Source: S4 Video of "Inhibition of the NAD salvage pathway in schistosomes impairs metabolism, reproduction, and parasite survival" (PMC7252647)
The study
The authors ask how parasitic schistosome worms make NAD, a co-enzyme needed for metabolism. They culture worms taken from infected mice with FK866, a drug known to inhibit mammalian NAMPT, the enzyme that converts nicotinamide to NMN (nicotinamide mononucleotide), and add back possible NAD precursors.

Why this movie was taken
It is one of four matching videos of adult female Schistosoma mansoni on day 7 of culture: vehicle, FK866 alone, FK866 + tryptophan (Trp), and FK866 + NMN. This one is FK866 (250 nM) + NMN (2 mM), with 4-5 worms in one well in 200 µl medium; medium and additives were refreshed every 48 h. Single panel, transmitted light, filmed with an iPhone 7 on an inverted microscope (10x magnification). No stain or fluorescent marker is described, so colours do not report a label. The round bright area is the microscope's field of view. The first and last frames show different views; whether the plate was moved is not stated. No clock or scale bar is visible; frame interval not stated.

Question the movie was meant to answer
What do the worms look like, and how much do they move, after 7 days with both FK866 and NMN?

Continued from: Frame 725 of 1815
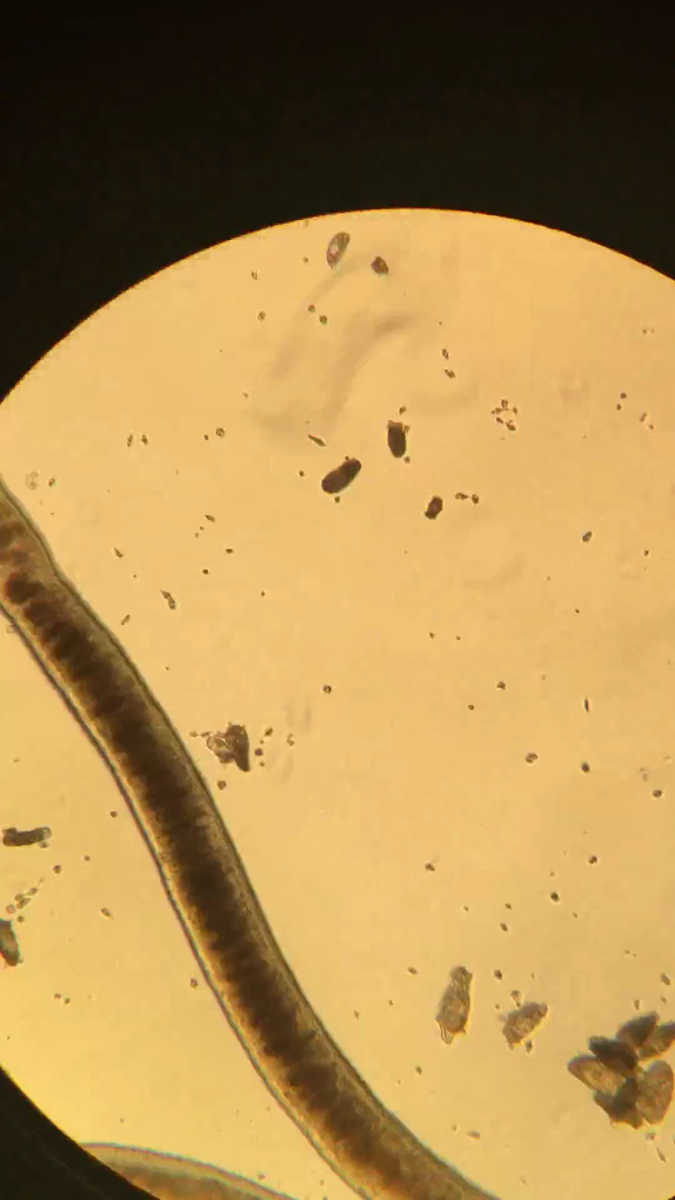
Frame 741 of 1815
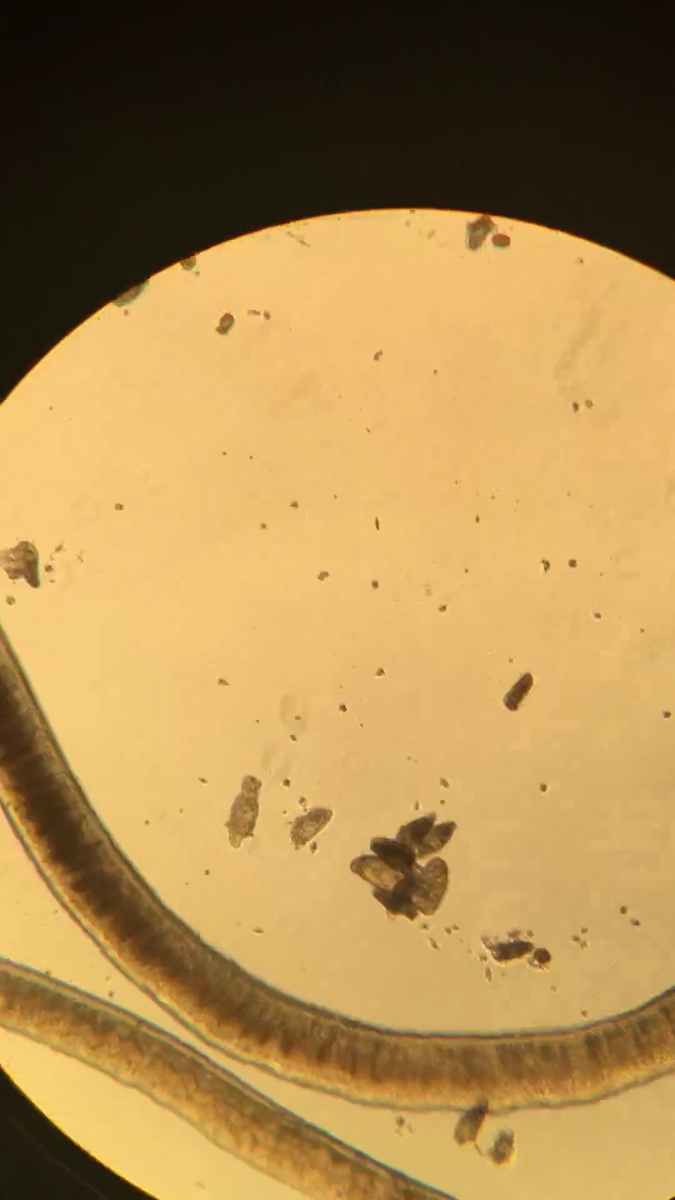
The neighbouring worm's hind body holds nearly still. The plate shift carries worms, eggs and debris together, and apart from a barely detectable widening of the gap to the debris clump, this body keeps its distance from them. The darkest stretch of its gut also stays level with the same debris, so no peristalsis is moving the contents. After the forebody bending just seen, this short rest says little about overall motility.

Further back, the worm's dark core gives way to paler tissue with fine cross-bands spanning most of its width. Less pigment probably fills the gut here, leaving vitellaria more visible, and the bands suggest a shortened, pleated body. The clear, even rim, probably tegument and muscle, remains unbroken around a broad bend.

The body lying alongside is the third worm's hind part again, just ahead of the tail seen earlier. It is paler and granular with no dark core, although the same worm's gut is darkly banded farther forward, so pigment probably thins toward this tail or vitellaria mask it. Some nearby egg-like bodies are clustered, while two are pale and ragged, perhaps malformed or degenerating eggs.

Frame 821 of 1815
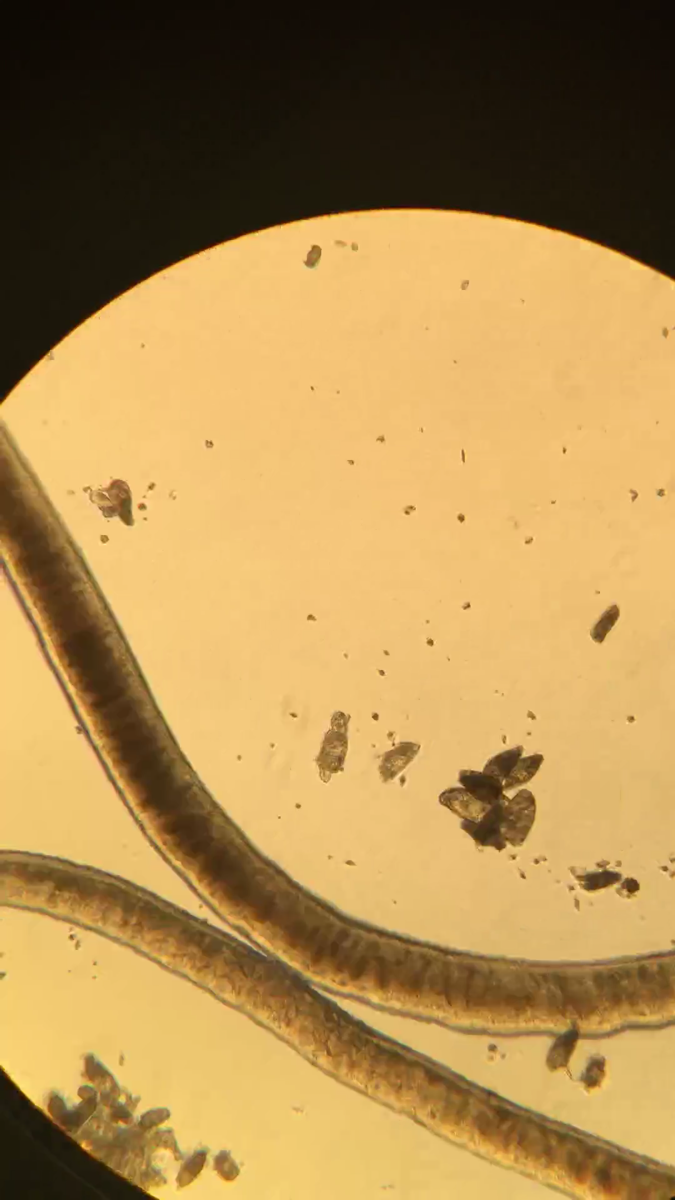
The neighbouring worm curls its tail slowly, so both ends of this worm have now been seen moving after FK866 plus NMN. The plate is first moved to follow the body to its tip, where the tail draws about its own width away from a fixed group of eggs, mostly early on, then nearly holds. Longitudinal muscle probably shortens on the inner side of the existing curve.

Once the plate is moved back, the third worm's pale granular hind body has come closer, closing most or all of the narrow gap beside the dark-gutted neighbouring worm. Eggs and debris show that the pale body did most of this shifting; passive pushing from outside the view is possible. Contact here need not mean attraction.

The neighbouring worm's tail is finely granular and largely free of dark gut contents, apart from a small dark spot. This fits vitellaria around a nearly empty hind gut, without showing whether yolk is still made. Both outlines remain smooth.

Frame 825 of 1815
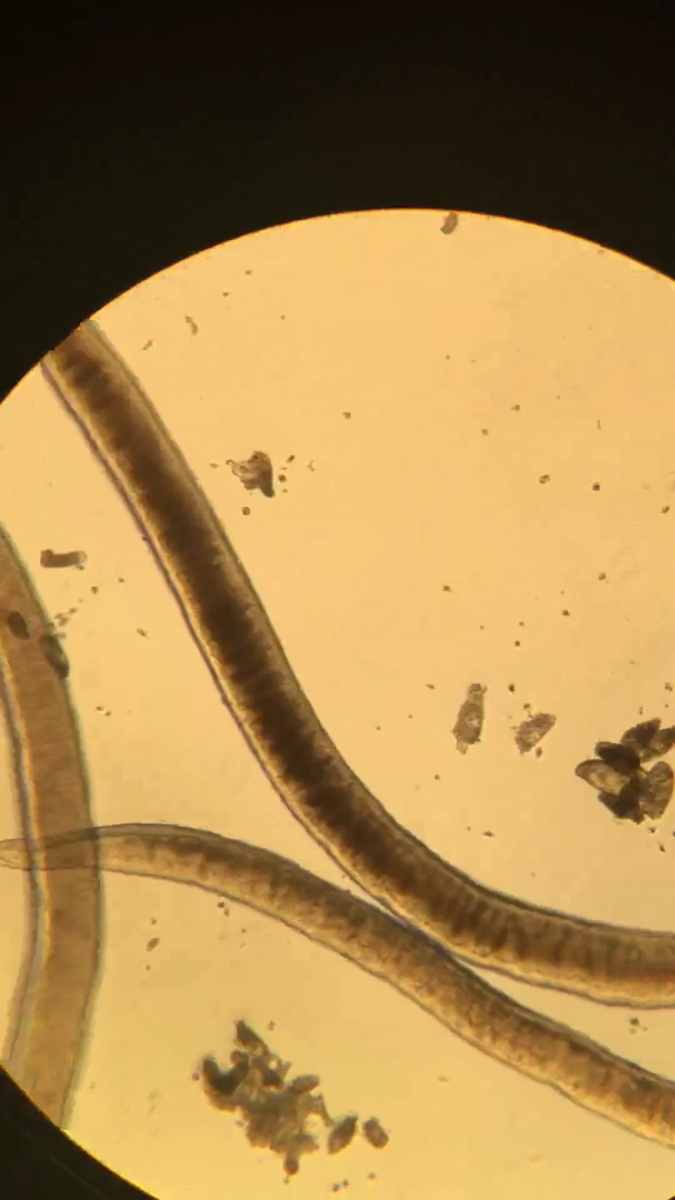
None of these worms clearly moves itself over this very short interval: the plate shift carries both bodies along with the eggs and debris, and their contact point keeps its place. The dark-gutted worm's pigment blocks also hold their positions, so no gut peristalsis is visible.

The shift brings back the third worm's slender, translucent tail, which lies above the same dark egg clump as before. Granular tissue that is likely vitellaria continues into the taper, as expected at a female's hind end, whereas the forebody normally lacks it.

Since it was last in view the tail has come to cross a broad, pale body, either another worm or a different stretch of one already seen. Fine cross-lines without a dark core suggest a gut low in pigment there, with slight wrinkling of the body wall as it shortens; two egg-like bodies overlap it. Paleness alone cannot distinguish an emptied gut from regional anatomy or reduced vitellaria. All visible outlines remain smooth.

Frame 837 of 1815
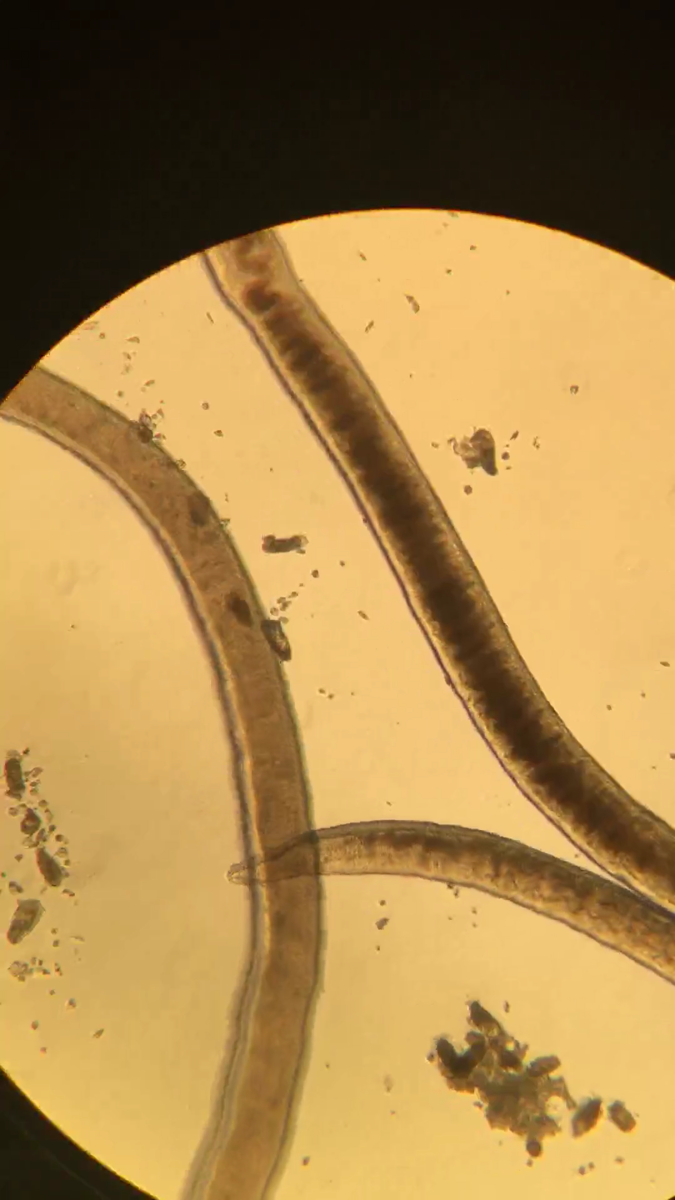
The third worm is flexing its slender tail, the first clear self-movement here since its hind body drifted toward its neighbour. The plate shift carries everything at first. Late in the interval the tip bends roughly its own width toward the large egg clump and draws back slightly along the crossing, while the broad body beneath it and the eggs keep their spacing. Longitudinal muscle probably shortens on that side. The whole tip is now in view: it is narrow and translucent, with fine lengthwise lines and no obvious sucker, as expected for the tail of a worm whose head was seen at its other end.

The broad pale body lacks a dark core along a longer stretch, so its pallor is not just a local gap between gut contents; low gut pigment or vitellaria masking the gut remain possible. It stays still against the eggs. The dark-gutted worm also rests, and its newly seen gut becomes a coarse zigzag toward its head, matching the earlier regional plan. All outlines remain smooth, with no blebbing visible.

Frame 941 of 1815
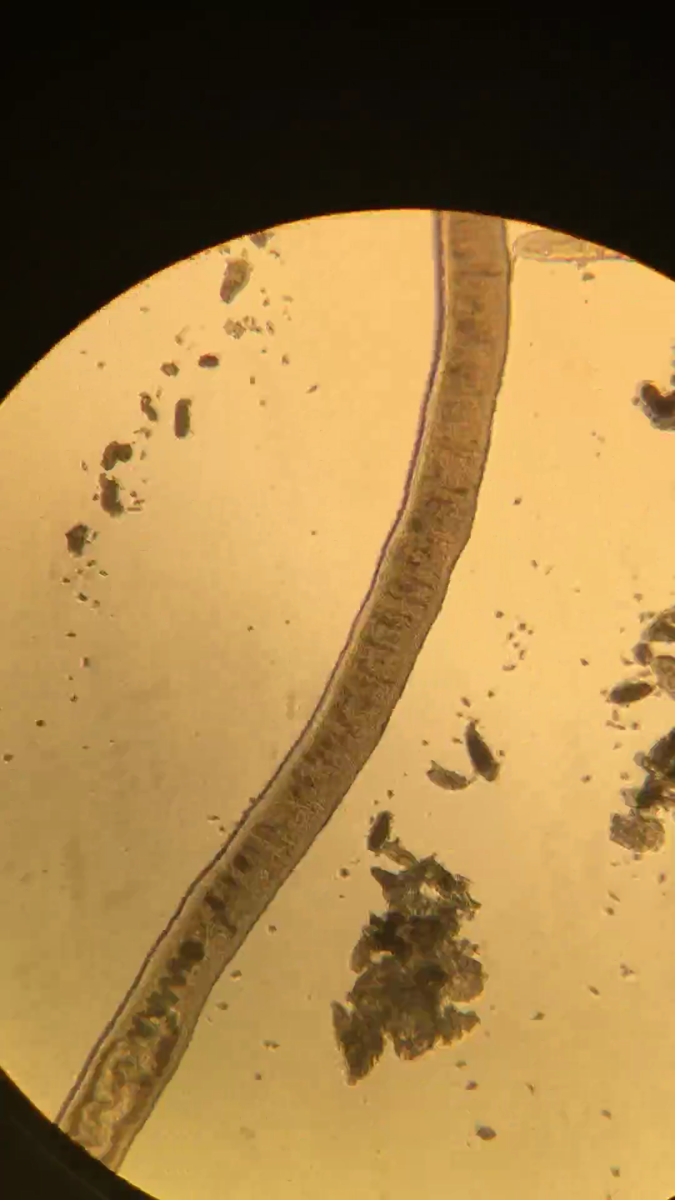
The third worm withdraws its tail and the broad worm beneath it slides sideways, so both keep some motility after FK866 plus NMN. The broad body moves first, clearing egg-like bodies it had overlapped by perhaps a third to half its width while those bodies keep their spacing; its own contraction or a push from elsewhere could do this. The crossing tail no longer spans it when the pair returns to view, ending beside its flank, probably through longitudinal muscle shortening. The rest is mostly plate movement along the broad worm.

One end of the broad worm tapers near the well wall, with granular tissue continuing into it, so it is probably the tail. In the other direction, faint cross-bands become dark gut blocks, then a zigzag beside a pale, winding structure, possibly a folded gut or part of the female reproductive tract. Its earlier pallor was therefore regional: this gut is not empty of pigment throughout. Several clumped bodies with pointed projections look like formed eggs, though not necessarily viable ones.

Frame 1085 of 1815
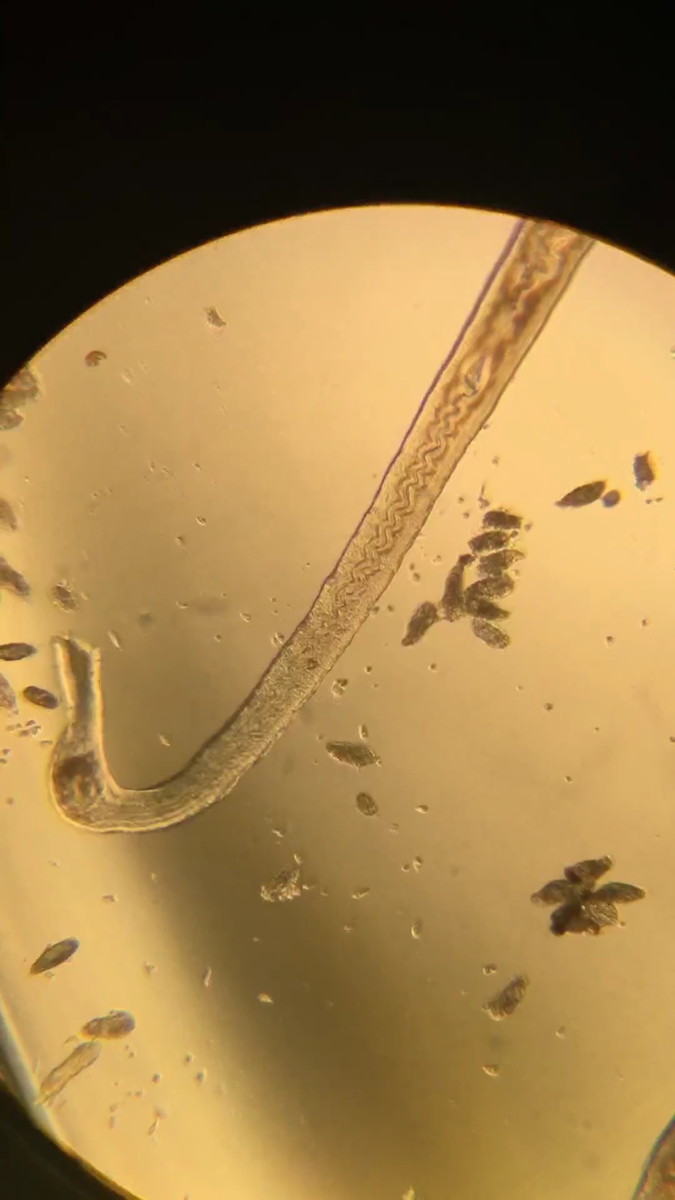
The broad worm is swinging its head through well over a right angle, so the worm that had looked mostly passive also has active front-end muscle after FK866 plus NMN. The plate is first moved along it toward the head, whose tip points along the well wall as it enters view. The head then straightens outward, swings to the opposite side among the eggs, folds into a sharp hook and draws clear of them. The forebody bow deepens by about a body width relative to a fixed egg cluster. Longitudinal muscle has probably relaxed on one flank and shortened on the other. The flared tip is most likely the oral sucker, with no attachment visible, supporting the opposite end as the tail.

The dark patch at the hook stays inside the body, consistent with pigment where the gut forks, and none is expelled. Farther back, two dark gut branches flank the pale winding structure before joining into one. In female schistosomes the branches pass round the uterus and ovary before uniting (PMC4133383), so this is more likely ovary or nearby reproductive duct than folded gut. The paler zigzags ahead of it are probably pleated gut branches low in pigment. The outline remains smooth even through the sharp bend.

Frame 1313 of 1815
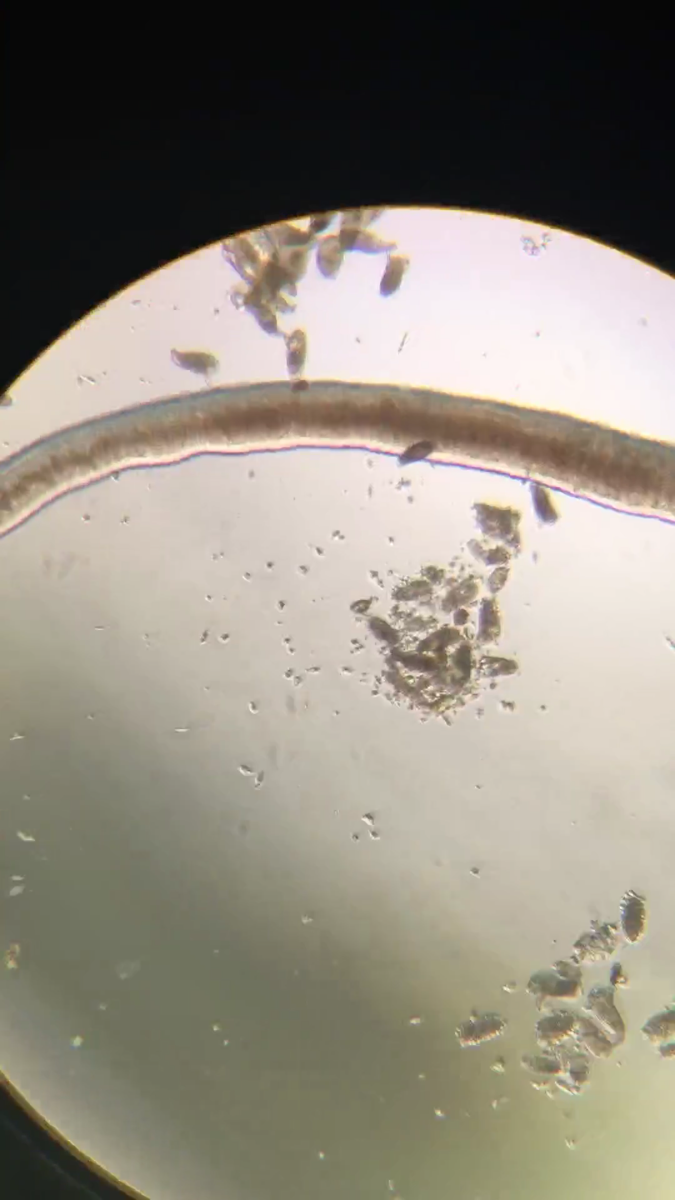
The broad worm reverses its head bend, and another worm, separate from the dark-gutted one whose head and tail were seen earlier, sweeps its body toward a fixed egg cluster, so active bending continues after FK866 plus NMN. The broad worm's head curls further toward nearby eggs, then swings to the opposite side while its forebody narrows and its bow flattens. The pigment patch stays at the hinge, where the gut probably forks; longitudinal muscle activity has probably switched sides. A dark spot now sits near the mouth, perhaps gut pigment moved forward, but none is expelled.

The other worm bows about three body widths, ending against the eggs, far more than the small early plate shift explains. Its own muscle probably drives this, perhaps from parts outside the view.

The plate then moves along this worm, revealing dense hind body, a pale bulge that is probably ovary, pleated gut, and a slender forebody and head lying near the well wall. These parts shift only slightly against debris. The outline stays smooth; the changed brightness does not indicate pigment loss.

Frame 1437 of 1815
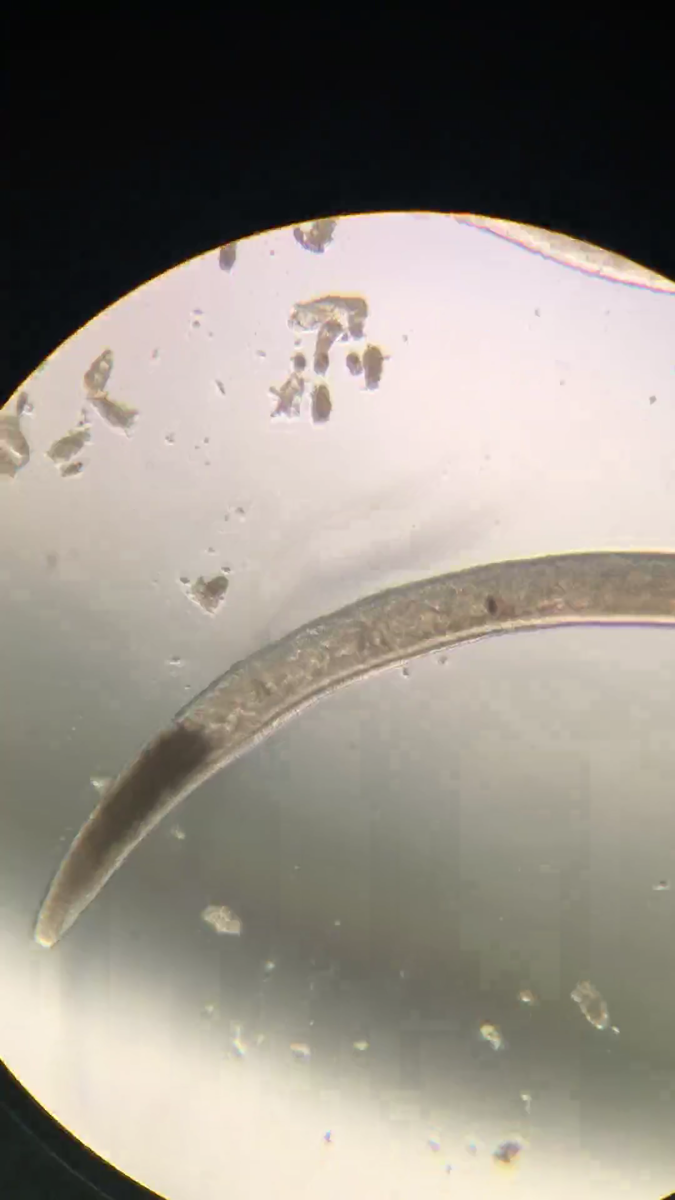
The third worm, back in view beside the egg clump where its head was first seen, tucks its head again. Its tip first lies across the upper worm of the opening view, then withdraws, blurs and curls into a tight hook, while the hinge and its pigment patch move little against debris. Forebody muscle probably shortens on one side, again lifting the tip partly out of focus, and the pigment stays inside.

The upper worm, whose front part has just been followed to the well wall, meanwhile moves about its own width away from that head, toward fixed debris, then rests. Its own bending probably widens the gap; nothing shows that touch triggered it.

The plate then moves to the lower worm of the opening view, whose tapered, suckerless end is probably its tail. Dark material fills it almost to the clear tip, with an abrupt front edge against paler granular tissue that is likely vitellaria. This fits haemozoin-rich contents pooled in the blind end of the gut, unlike the nearly empty tail seen earlier, so gut filling varies between worms. This tail only slides slightly against debris, and its outline stays smooth.

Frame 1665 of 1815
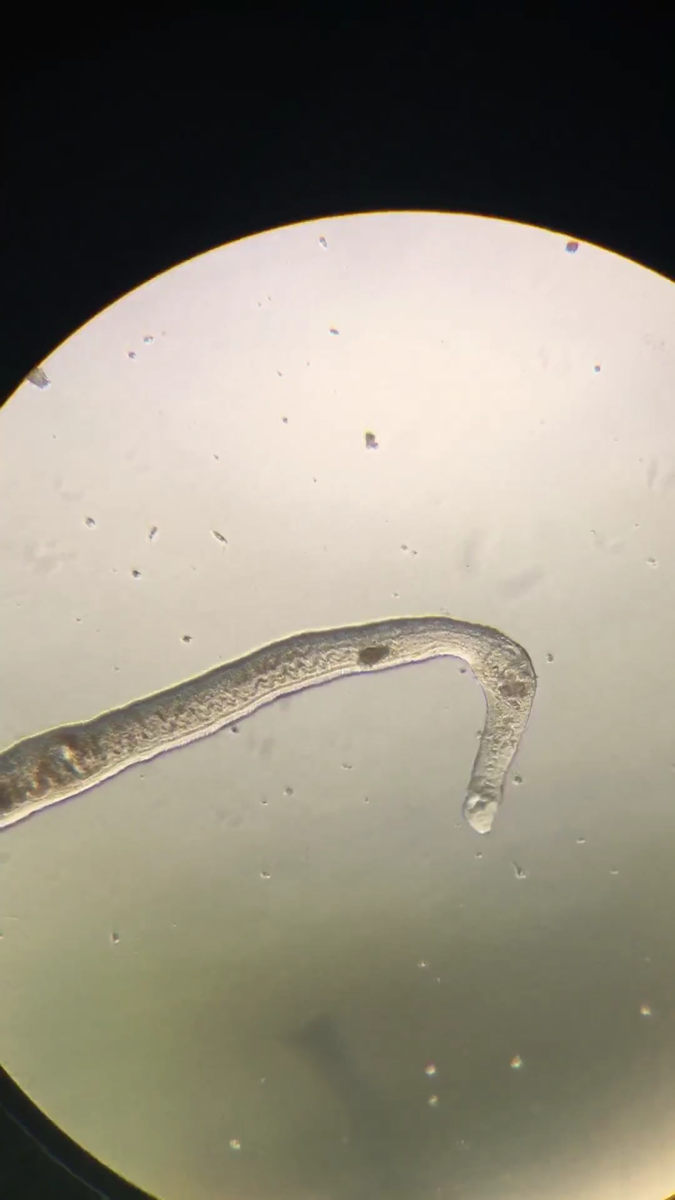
The worm with the pigment-filled tail swings its head from one side to the other, so its forebody muscle can quickly reverse a bend after FK866 plus NMN. The plate first moves along this worm from tail to head, and finding a head at the far end supports the tail identification. The head, pointing away from the body, then folds into a hairpin, and its tip reaches an egg-like body. It flips to the opposite side and curls tighter. Longitudinal muscle has probably relaxed on one flank and shortened on the other.

The forebody behind also slides across that egg-like body, so the dark oval now over it is not gut contents. The pigment patch stays at the hinge, with no expulsion visible.

Between tail and head, dense hind body, probably rich in vitellaria, gives way to a pale, possible ovary region flanked by dark gut, then to a fine zigzag that is probably pleated gut with little pigment. The outline stays smooth through both bends.

